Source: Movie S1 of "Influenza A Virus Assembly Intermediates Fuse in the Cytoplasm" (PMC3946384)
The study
Influenza A virus has eight separate viral RNA (vRNA) segments, copied in the nucleus and packaged into virions at the plasma membrane. The authors use four-colour RNA FISH in fixed cells and a fluorescent virus in live cells to study how the segments are transported and assembled.

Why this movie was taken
It is live 3D imaging of MDCK (canine kidney) cells infected with WSN PA-GFP, an A/WSN/1933 (H1N1) virus whose polymerase protein PA is fused to full-length GFP. The single grey channel is PA-GFP, used as a stand-in for vRNA segments. Cells were infected at MOI 5, and imaging began 16 h later by inverted selective-plane illumination microscopy (iSPIM): 40 planes 1 µm apart, one volume every 2 s. The frames are probably maximum projections, but this is not stated for this movie. The caption says 30 min; the printed clock runs from 00:00:00 to 00:14:58, about 15 min. Scale bar 10 µm.

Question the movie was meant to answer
Where is the PA-GFP signal in infected cells, and how, if at all, does it move over time?

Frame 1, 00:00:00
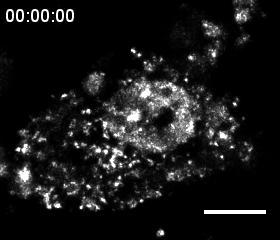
This MDCK cell is about 16 h into infection, with viral genome replication and cytoplasmic genome transport apparently under way together. Influenza transcribes and copies its genome in the nucleus. There, each vRNA, coated with nucleoprotein and bound by one PB1-PB2-PA polymerase, forms a vRNP. From other work, vRNPs leave through nuclear pores by CRM1-dependent export with M1 and NEP, then travel largely on Rab11-positive recycling endosomes, partly along microtubules, to the plasma membrane for budding (PMC3120830). The movie asks whether the PA-GFP-marked structures move, and whether they meet or exchange material on the way.

PA-GFP fills an oval nucleus roughly 15 µm long, as expected for newly made polymerase imported to work there. It is excluded from dark pockets that are probably nucleoli, and is concentrated in a few patches that could be polymerase-rich sites. The largest pocket is almost signal-free, which suits a thin optical section better than a deep projection, so overlying cytoplasmic clusters are a less likely source of those patches. Outside, PA-GFP is in discrete puncta rather than spread evenly, crowded beside the nucleus and scattered to the cell edge. That fits exported vRNPs gathered on carriers, with brighter puncta probably holding many complexes. Nuclear PA-GFP may include polymerase not bound to vRNA, so the puncta are the better proxy for segments. Motion cannot be judged yet.

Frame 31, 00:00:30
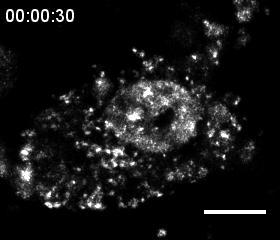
Most cytoplasmic PA-GFP carriers jitter near one place over seconds, and the population reshuffles over tens of seconds, while the nuclear pool is nearly static. Between the nucleus and the cell's far edge, about two-thirds of the puncta still have a counterpart within half a micron after 6 s, but fewer than half after 30 s. That fits vRNPs on carriers that are mostly confined or paused, probably with intermittent excursions, though puncta passing between planes add to the turnover. In other MDCK cells, single vRNP runs average 1.45 µm/s over 2.7 µm (PMC3120830), so a fast run would be over in about one 2 s volume and could not be followed here.

Larger assemblies are steadier. The crowded zone beside the nucleus keeps its place while its puncta reshuffle, as a recycling-endosome hub might, and the largest cluster at the cell edge barely moves, perhaps because it is tethered or too bulky to transport. Puncta along the lower margin regroup into tighter clumps, but contact alone cannot show fusion or exchange of segments.

The nuclear patches hold their positions beside the signal-poor pocket, favouring intranuclear sites over passing cytoplasmic clusters. No export event is resolved.

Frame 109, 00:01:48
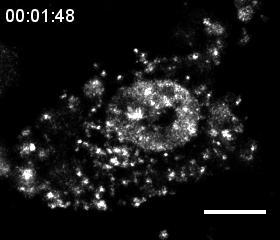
The infected cell's vRNP carriers separate into slowly shifting and held populations, with no net shift of PA-GFP from nucleus to cytoplasm or from hub to cell edge. Beside the nucleus, a short row of puncta, including the one at its outer end, stays in nearly the same place for 78 s while signal just below it rearranges. Part of the hub therefore seems anchored, perhaps along a microtubule or on a recycling-endosome membrane, though puncta at a fixed site could also be replaced.

Toward the far edge, hazy groups tighten into bright spots and loosen again, so they are probably carriers meeting and separating rather than lasting fusions. Along the lower margin, one loose patch ends as a more compact cluster, which could be gathering or merging. A rounded cluster about 3 µm wide near the nucleus wobbles by a micron or so without travelling, and the largest edge cluster remains in place.

The main nuclear patch persists, again favouring a stable intranuclear site.

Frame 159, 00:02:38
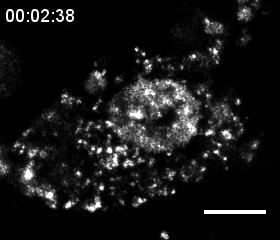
One vRNP carrier can now be followed between two cortical clusters, while some deeper ones stay held. At the far edge, the brightest punctum leaves its group at about 01:48 and moves a little over 2 µm to the largest edge cluster by 02:10, at about 0.1 µm/s, after which it cannot be told from that cluster. It has probably joined it, though fusion is not shown. This is some ten times slower than typical vRNP runs in other MDCK cells (PMC3120830), so it may be a hindered or stop-and-go ride rather than one free motor run. The group it left loosens to haze.

Along the lower margin, scattered puncta first form a nearly continuous chain, by about 02:12, which then breaks up into separate compact clumps by 02:30-02:38. This could be carriers clustering at the cortex, where segments might meet before budding, but clumping shows neither fusion nor assembly of a genome set.

One isolated punctum midway between hub and edge keeps its place for the full 50 s while its neighbours come and go, so holding is not confined to the perinuclear hub or to bulky clusters. It may be tethered to cytoskeleton or membrane. The perinuclear row also persists, now as more distinct spots, supporting an anchored scaffold. The nuclear patches remain, with no export event resolved.

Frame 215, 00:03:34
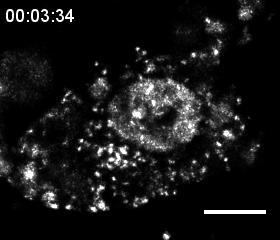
The vRNP carriers keep reshuffling around anchored sites, and the rounded cluster beside the nucleus now loses its bright cap. Up to about 02:56 PA-GFP is concentrated on the cap. By 03:16 the cluster is dimmer and more even, with a bright punctum just beyond it, and by 03:34 it lies about a micron closer to the nucleus. Carriers may have left a larger membrane compartment, or the cluster may have slid away from puncta that stayed put.

In the hub, the short row holds through 03:24, while the clump below tightens, then opens into separate puncta by 03:34. That again fits reversible crowding on a stable scaffold. Along the lower margin, part of the loose chain becomes discrete clumps.

The main nuclear patch changes outline but not place. A faint, round, diffuse body, perhaps a neighbour's nucleus or a loosely attached cell, enters by about 5 µm, fastest at first; this is cell-scale movement, not vRNP transport.

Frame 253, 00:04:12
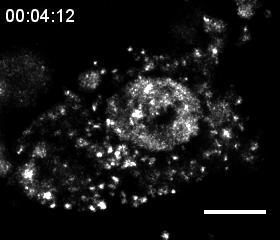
The rounded PA-GFP body beside the nucleus reverses course, moving a little over 1 µm by 03:52, partly outward and partly along the cell margin, then edging only slightly farther by 04:12. Two puncta just beyond it barely move meanwhile, so the body probably slides past anchored neighbours as a unit. That favours the sliding explanation over carriers leaving it. It could be a swollen endosomal compartment or a small cell protrusion; PA-GFP alone cannot tell.

In the hub, two bright puncta hold their spacing for nearly the whole 38 s, one shifting about half a micron at the end, while the clump beside them blurs together and reopens. Anchored and exchanging carriers thus sit within a micron or two of each other. Near the far edge, a loose group draws into a round cluster by 04:00 and stays compact, so some clustering outlasts brief encounters, though fusion is not shown.

A bright punctum persists at the nuclear margin, but it does not visibly emerge, so it is no evidence of export. The nuclear patches remain in place.

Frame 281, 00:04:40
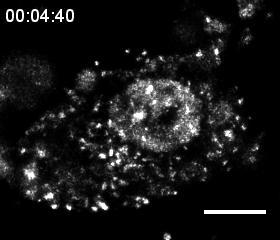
Carriers line up again along a path occupied earlier, a further hint that vRNP traffic follows lasting tracks, although none can be followed along this one. Outward of the hub, a loose PA-GFP group still ends in the sharp outer punctum that has kept its place since the start. By 04:36 a thin, uneven trail joins it to the hub's paired puncta, close to where the earlier row ran, and by 04:40 the part nearest the hub has faded. This could be carriers strung along a microtubule or a stretched recycling-endosome tubule; chance alignment is less likely the second time but remains possible. On the hub's other side, a clump of puncta spreads into a short row by 04:36-04:40.

The paired puncta again hold their positions while the clump beside them rearranges, and the brightest puncta on the lower margin stay put as dimmer ones just inside redistribute. Holding at the cortex would suit budding sites, but no release is visible. The round edge cluster that formed by 04:00 keeps its place, though its outline varies. The nuclear patches are unchanged.

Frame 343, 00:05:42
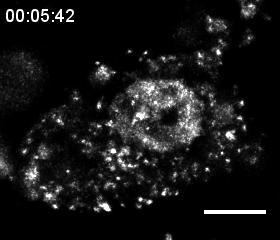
The perinuclear hub reorganises around part of its fixed scaffold. The two long-held puncta keep their spacing to about 05:12, then only the one nearer the nucleus stays in place while its partner moves or is replaced, so some attachments last only minutes. Others are firmer: the sharp outer punctum of the group beside the hub has been in place since the start. Beside the pair, the clump opens into a curved row by 05:20 that lasts through 05:42 as a C-shape about 3 µm across. The vRNP carriers may be lining a membrane compartment or skirting an unlabelled organelle.

The rounded PA-GFP body moves about 1.5 µm inward and sideways by 05:12, creeps back, then jumps about 2 µm outward in the last 10 s onto neighbouring puncta. It looks brighter there, but overlap could explain that without fusion.

Most lower-margin clusters and the big edge cluster stay put, again showing no flow to or release from the cortex.

The upper nuclear patch dims and narrows after 05:00 but is still visible at 05:42, so it is less constant than the main patch, which persists but becomes elongated.

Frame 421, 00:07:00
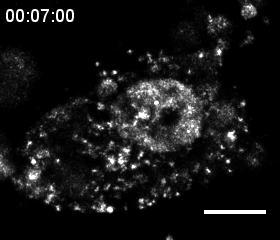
The rounded PA-GFP body beside the nucleus shuttles past a fixed group of vRNP carriers without absorbing them. It slides 1-2 µm inward by 05:56, returns outward by 06:20, stays near there apart from a brief inward dip at 06:40, then moves back about 2 µm in the last 12 s. Several puncta are left at its outer stop, two of them close to where puncta flanked it at 05:42, and the body itself looks dimmer and more even. This supports overlap, not fusion, as the cause of its earlier brightening.

Between the cell margin and the hub, a bright carrier separates from a small group at about 06:26 and moves nearly 2 µm inward by 06:50, in unequal steps, before it blurs. Carriers can therefore travel away from the edge as well as toward it, at least over short distances.

In the hub, the C-shaped row breaks up by about 06:20 and its carriers crowd into a compact clump by 06:48, so it was a passing arrangement rather than a lasting coat on one compartment. At the far edge, the round cluster finally loosens by 07:00, while a bright punctum about 2 µm away holds from 05:56. Clustering there remains reversible even after minutes, and nearby carriers probably differ in tethering.

The lower-margin clusters and main nuclear patch persist; neither release nor export is resolved.

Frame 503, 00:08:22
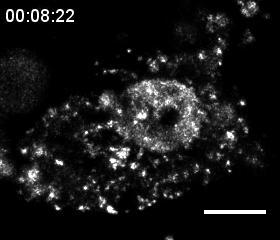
A vRNP carrier makes the clearest directed move so far and meets a tethered one. The bright punctum beside the largest edge cluster creeps inward from about 07:22, then from 07:56 moves steadily about 2 µm in 14 s, roughly 0.14 µm/s, to a dim punctum that has held its place between edge and hub. They are one bright spot by 08:10, elongated by 08:22. A mobile carrier has therefore travelled about 3.5 µm away from the cortex and stopped against a held one. In other cells Rab11A foci also merge with stalled foci (PMC6946661), and such meetings could bring segments together, but fusion and exchange are not shown. The pace is far below typical microtubule runs, so the drive is uncertain.

Beside the hub, carriers draw into a loop around a signal-poor space roughly 4 µm across. Its side nearest the nucleus is partly marked at 07:00, the outer side sharpens by 07:56, and by 08:22 the loop is almost closed. They may be skirting a vacuole or other unlabelled organelle, though chance alignment remains possible. The edge group that loosened at 07:00 re-tightens by 07:28, so this cortical site seems to gather carriers repeatedly.

The rounded body ends about 2 µm farther inward than at 07:00, against the nuclear margin, while puncta remain at its outer stop. The main nuclear patch and lower-margin clusters persist, with no export or release resolved.

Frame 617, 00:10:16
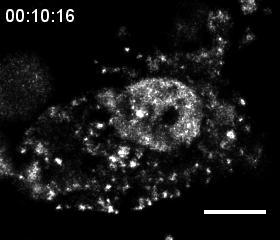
The vRNP carriers keep the loop beside the hub for the whole 114 s, though its puncta are spaced differently at almost every look and its outer side is patchier by 10:16. A lasting outline with changing carriers makes chance alignment less likely and suggests they are bordering an unlabelled organelle or vacuole.

A second alignment forms nearer the lower margin. From about 09:38, carriers make a hazy row running inward from the large edge cluster, roughly 3 µm inside the margin and still present at 10:16. They may share a microtubule or membrane border, but no directed run is resolved.

The elongated punctum midway to the far edge stays put and bright, so its carriers probably remain together on a tether. The large edge cluster, in contrast, loosens and dims after 09:38, so even bulky clusters can reorganise, although a shift in depth could contribute. The rounded body also dims by 10:16 without travelling far. The main nuclear patch persists, with no export or release resolved.

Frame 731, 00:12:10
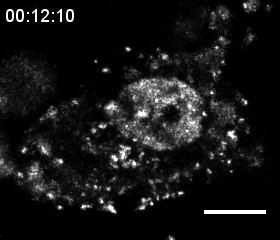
The rounded PA-GFP body beside the nucleus moves more like a flexible surface protrusion, or a fragment stuck to the cell, than a vRNP carrier on a track. It swings about 2.5 µm outward by 10:36, then comes back more slowly, passing its 10:16 position and ending about 2 µm closer to the hub. A similar speckled round body drifts into view clear of the cell's lower margin at about 10:28, bobs by a micron or so, and drifts back out of view the way it came by about 11:45. It is evidently free of this cell, so PA-GFP-bearing fragments can lie outside cells here. This likeness weakens the swollen-endosome reading, though one cannot be identified from the other.

The vRNP carriers in the hub do not follow these swings. Two bright outer puncta hold their spacing while the material between them regroups, again consistent with local anchoring. The loop beside the hub persists, with gaps, but the row near the lower margin breaks into scattered puncta, so that alignment was temporary. The punctum midway to the far edge stays put.

The main nuclear patch briefly appears fragmented at 10:36 but remains in place; neither export nor release is resolved.

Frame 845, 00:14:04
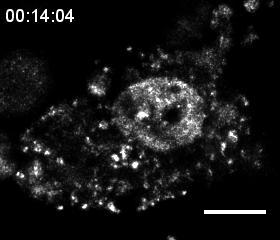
The rounded PA-GFP body makes its largest outward swing so far, while the vRNP carriers behind it stay tethered. It moves about 3 µm away from the hub and nuclear margin by 12:28 and about 1.5 µm farther by 12:48, slips back roughly 1 µm by 13:26, then stays near there. Its brightest side shifts from the outer to the inner face, so it may be rolling or its contents rearranging. No carriers trail it, again favouring a protrusion or attached fragment.

Beside the nucleus, one of two neighbouring carriers is lost as a separate spot by 12:28. The other holds its place, becomes bright and compact at 13:08, then dims and spreads by 14:04. This could be brief clustering on a tether, although fusion or a depth change remains possible. Near the far edge, an elongated cluster resolves into separate puncta from 12:28, again showing that clustering is reversible.

The hub's two outer puncta keep their spacing, while the loop beside it becomes patchier. The main nuclear patch and lower-margin clusters persist, with no export or release resolved.

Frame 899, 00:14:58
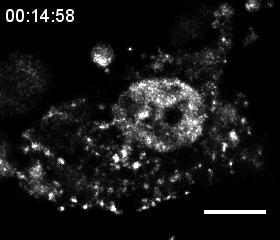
The rounded PA-GFP body leaves the nuclear margin farther behind while the vRNP carriers stay near theirs. It moves about 2 µm outward by 14:12, pauses, then drifts roughly 3 µm more by 14:58, crossing a small held punctum without carrying it along and ending round and surrounded by nearly signal-free space. That further favours a protrusion or loosely attached fragment, though an unlabelled link to the cell cannot be seen.

Beside the nucleus, the carrier that had dimmed and spread becomes a short row by 14:12. By 14:58 it reaches toward the nuclear margin and borders the loop's signal-poor space. Carriers may be spreading along a membrane or microtubule there; this is not evidence of export. At the cortex, haze near the large edge cluster condenses into a compact punctum by about 14:32, while the hub's outer pair and most lower-margin clusters hold.

Over 15 min, PA-GFP thus shows a steady nuclear pool and cytoplasmic carriers that mostly jitter and tether locally, meet and separate, and now and then travel a few microns, without resolved export, fusion or release.

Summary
In influenza infection, the viral polymerase copies the genome in the nucleus. From other work, vRNPs then leave through nuclear pores and ride largely Rab11-positive endosomes to the plasma membrane (PMC3120830). Here PA-GFP marks a nuclear pool, excluded from probable nucleoli, and cytoplasmic puncta, probably vRNP carriers, from 00:00 to 14:58. Most carriers jitter near one place and reshuffle over tens of seconds. Some stay tethered far longer: one punctum beside the hub is held throughout, and another, midway to the edge, from about 06:10. A few travel 2-4 µm at about 0.1 µm/s, between cortical clusters (01:48-02:10) and inward from the edge to the midway punctum (07:22-08:10). Carriers also cluster and separate: a cortical chain forms by 02:12 and breaks up by 02:38, and a C-shaped row lasts from 05:20 to about 06:20. From about 08:22 they border a signal-poor space beside the nucleus. Distinct puncta in the cytoplasm on the hub side fall by more than a third, and the largest edge cluster disperses, while mean nuclear signal falls by less than a tenth. Bleaching alone therefore does not explain the loss; dispersal, thinning or depth changes could. The cell drifts slowly by 1-1.5 µm, which is not vRNP transport.

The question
Partly answered. PA-GFP is in the nucleus and in discrete cytoplasmic puncta in every frame. The cytoplasmic puncta are dynamic but mostly local: about three-quarters still have a counterpart within half a micron after 6 s, and about half after 2 min. Groups form and loosen (02:12-02:38, 03:34, 05:20-06:20), and individual carriers can occasionally be followed from one site to another (01:48-02:10, 06:26-06:50, 07:22-08:10). The nuclear pool largely keeps its distribution. Faster microtubule runs, which in other MDCK cells average 1.45 µm/s over 2.7 µm (PMC3120830), would be missed at one volume every 2 s. Nuclear export, true fusion and budding are not resolved. PA-GFP cannot identify individual segments, so meeting carriers might exchange segments, but this movie does not show it.

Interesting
First, a carrier leaves the edge, moves inward and stops against a held punctum by 08:10, and the two stay together. I am confident of the move and the contact, unsure of fusion. It could be a place where segments meet, or just two carriers caught on one tether. Two-colour segment labels with Rab11 imaging, and microtubule or actin drugs, would test this.

Second, carriers border a signal-poor space beside the nucleus from about 08:22 to 14:58. It could be a vacuole, lipid droplet or swollen endosome. I am moderately sure of the space, unsure of its identity. Live membrane, lysosome and lipid dyes would test this.

Third, the main bright nuclear patch lasts throughout, though its outline changes. It could be a polymerase-rich replication site or an accumulation of free PA. I am fairly sure it persists, unsure of its function. Photobleaching recovery, plus vRNA FISH in the same cell, could separate these.

Fourth, the speckled rounded body shuttles beside the nucleus, then ends several microns away at 14:58. It may be a protrusion, bleb or attached fragment; a similar body drifts past outside the cell at 10:28-11:45. I am confident it moves, unsure of its nature. A plasma-membrane marker would show any link to the cell, and an apoptosis reporter would test for dying-cell debris.

